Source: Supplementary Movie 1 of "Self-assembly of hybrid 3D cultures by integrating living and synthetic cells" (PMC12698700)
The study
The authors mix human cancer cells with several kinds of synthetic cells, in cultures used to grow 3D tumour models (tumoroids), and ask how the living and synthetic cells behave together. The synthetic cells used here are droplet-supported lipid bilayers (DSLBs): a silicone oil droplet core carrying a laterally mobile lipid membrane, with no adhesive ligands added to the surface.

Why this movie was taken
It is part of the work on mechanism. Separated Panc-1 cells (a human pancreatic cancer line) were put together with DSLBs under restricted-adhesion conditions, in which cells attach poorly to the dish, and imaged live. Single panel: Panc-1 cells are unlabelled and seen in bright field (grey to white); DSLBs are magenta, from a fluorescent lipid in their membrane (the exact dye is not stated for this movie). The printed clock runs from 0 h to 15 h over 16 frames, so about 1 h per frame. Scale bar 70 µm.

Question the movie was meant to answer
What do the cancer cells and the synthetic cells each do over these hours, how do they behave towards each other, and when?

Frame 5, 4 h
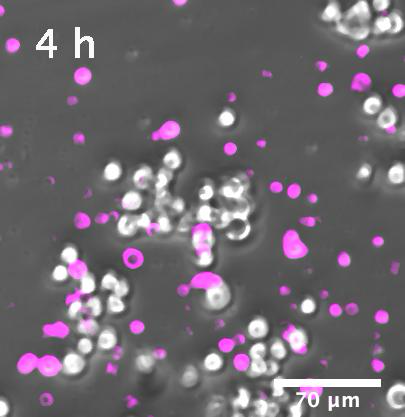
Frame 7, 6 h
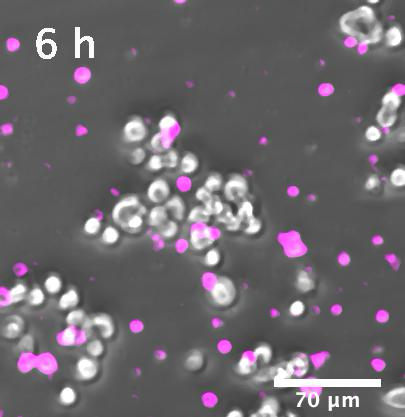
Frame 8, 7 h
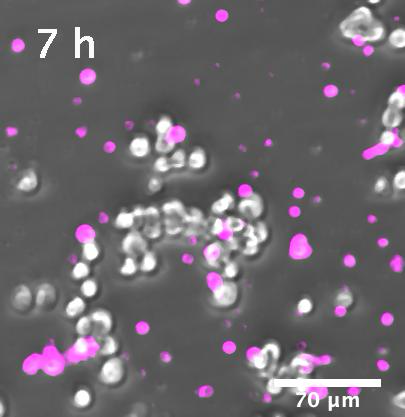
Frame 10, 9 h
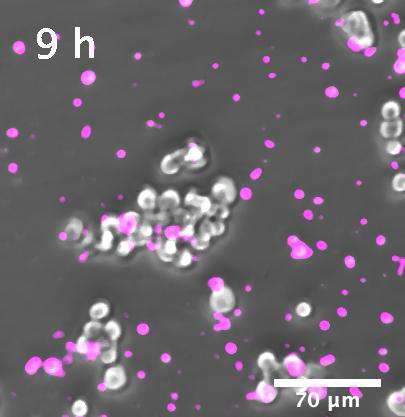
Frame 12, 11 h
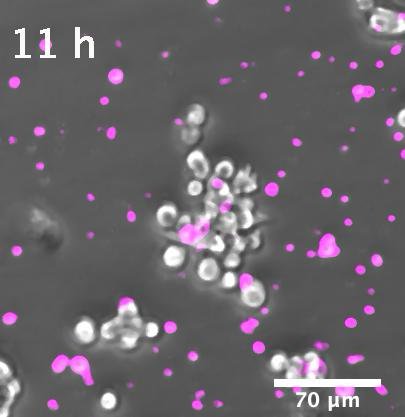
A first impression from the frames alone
The long-lived cell–DSLB pair stays fixed relative to the field, so its persistence alone need not mean adhesion. Seen: from about 4 to 11 h this cell keeps nearly the same offset from the large lobed DSLB to its right, while other cells move tens of micrometres. The main aggregate approaches and leaves it. Inference: the cell may be anchored to the dish beside an equally anchored droplet. This weakens the earlier reading of 8 h of membrane adhesion. The better adhesion evidence is the earlier turn of the pair at 2–3 h and the changing cap angle. It may also be an unusual cell that overcame restricted adhesion.

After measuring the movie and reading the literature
Synthetic droplet stays put while cell shifts beside it
Once the camera's drift is removed, one synthetic droplet keeps the same place for about 13 hours while the cancer cell touching it shifts around it and then fades from view, so their long companionship does not by itself show that the cell is gripping the droplet.

No flow or pulling test and no image of contact with the dish exists here, so what holds the droplet and whether the cell grips it stay open. The account below rests on one pair.

The paper says cancer cells adhere to ligand-free synthetic droplets and pull them into growing tumoroids. The first reader noted one cell with a droplet cap and objected that a pair staying together because both sit still says little about adhesion. The caution holds, but details change.

The field drifts sideways by about 89 pixels (59 µm) from 3 to 15 h. From 3 h, 11–35 droplets agree on each hourly shift, so drift can be removed. The cap droplet then stays within about 3 µm from 3 to 15 h, leaving out 4 h, when it merges with a neighbour; the large lobed droplet is about as still. A weaker registration extends this to 2 h. Such droplets are a minority: 15 of 50 are fixed from 9 to 15 h. Sticking to the dish is a plausible inference, as the protocol uses untreated wells, though the dish for this movie is not stated. 

The cell is less fixed. It moves 0.5–4.5 µm per hour, against a fit error of 0.6 µm. One isolated cell without a cap was comparably confined, with a spread of 4.1 against 2.9 µm, so no special anchoring of the cell is needed. The "turn of the pair" at 2–3 h is the cell moving 11.3 µm around a still droplet. That fits a cell tethered to a fixed post, or one rolling past an obstacle.

At 11 h aggregate cells reach the pair; by 12 h the cell is a faint ghost, while the droplet remains to 15 h. Death, lifting and focus change cannot be told apart. A droplet doublet also stays put, within about 1 µm from 4 to 15 h, while a cell touches and leaves it.

One count goes against any broader claim. Of droplets touching cells at the start of two overlapping windows, 10 of 11 and 10 of 12 were not fixed, and few fixed droplets were ever touched. This agrees with the paper's view that cells often displace the droplets they meet, although merging or lost matches also count as not fixed. The paper's contacts, microscopy and PEG result are not contradicted.

The nearest opened work shows protein-coated particles held on a surface in still liquid but depositing negligibly under flow. What remains is a small caveat: this particular pair should not be used as evidence of adhesion from persistence alone.

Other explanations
1. Cell adheres to a dish-fixed droplet (about 45%; compatible with the best reading). For: contact at every hourly frame from 2 to 11 h despite an 11.3 µm move; actin-rich contacts in the paper's fixed sample. Against: no force or joint movement seen.
2. Cell anchored to the dish (about 15%). For: larger and paler than many cells, slightly more confined than the 1 control (2.9 against 4.1 µm). Against: round, and steps of up to 4.5 µm against 0.6 µm fit error.
3. Nothing anchored, only still medium. About 20% for the cell, where the control is also slow; under 10% for the droplet, which stays within about 3 µm while a cell and aggregate move against it.
4. Registration artefact (under 5%). Registration uses fixed droplets, but 11–35 agree at each step.
5. The 12 h fading: death, lifting or focus change; the movie does not separate them.

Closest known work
PMC12698700 (source, opened): same cells and DSLBs; reports adhesion and pulling, and does not separate fixed from mobile droplets.
PMC11279952 (opened): albumin-coated polymer microparticles deposit on silica by diffusion with negligible desorption in the run shown (pH 4, 10 mM NaCl). Same: protein-coated particles held by a surface. Different: no cells, no lipid-coated oil droplets, other surface and medium. It also counts against easy sticking: under flow, coated particles deposited negligibly at pH 4 and 7.4.
PMC5607343 (search abstract only): stresses inside spheroids; no dish-fixed droplets.
Left as new: one pair in which a DSLB keeps its place while its cell moves and fades. Seven searches found no such report.

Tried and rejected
Droplet voting for frames 1–4 was at chance, so 0–2 h is unmeasured. Hough fit of the cell failed, replaced by a ring fit that is not usable for frames 13–16. Aggregate mask merged with neighbours, not used. Withdrawn from my first version: cell wander equal to fit scatter (fit error is 0.6 µm), a dish-fixed class of droplets left behind in general (contact counts go against it), and the claim that other droplets move within aggregates as a measured result (seen by eye only). Movie 2 has no comparable pair.

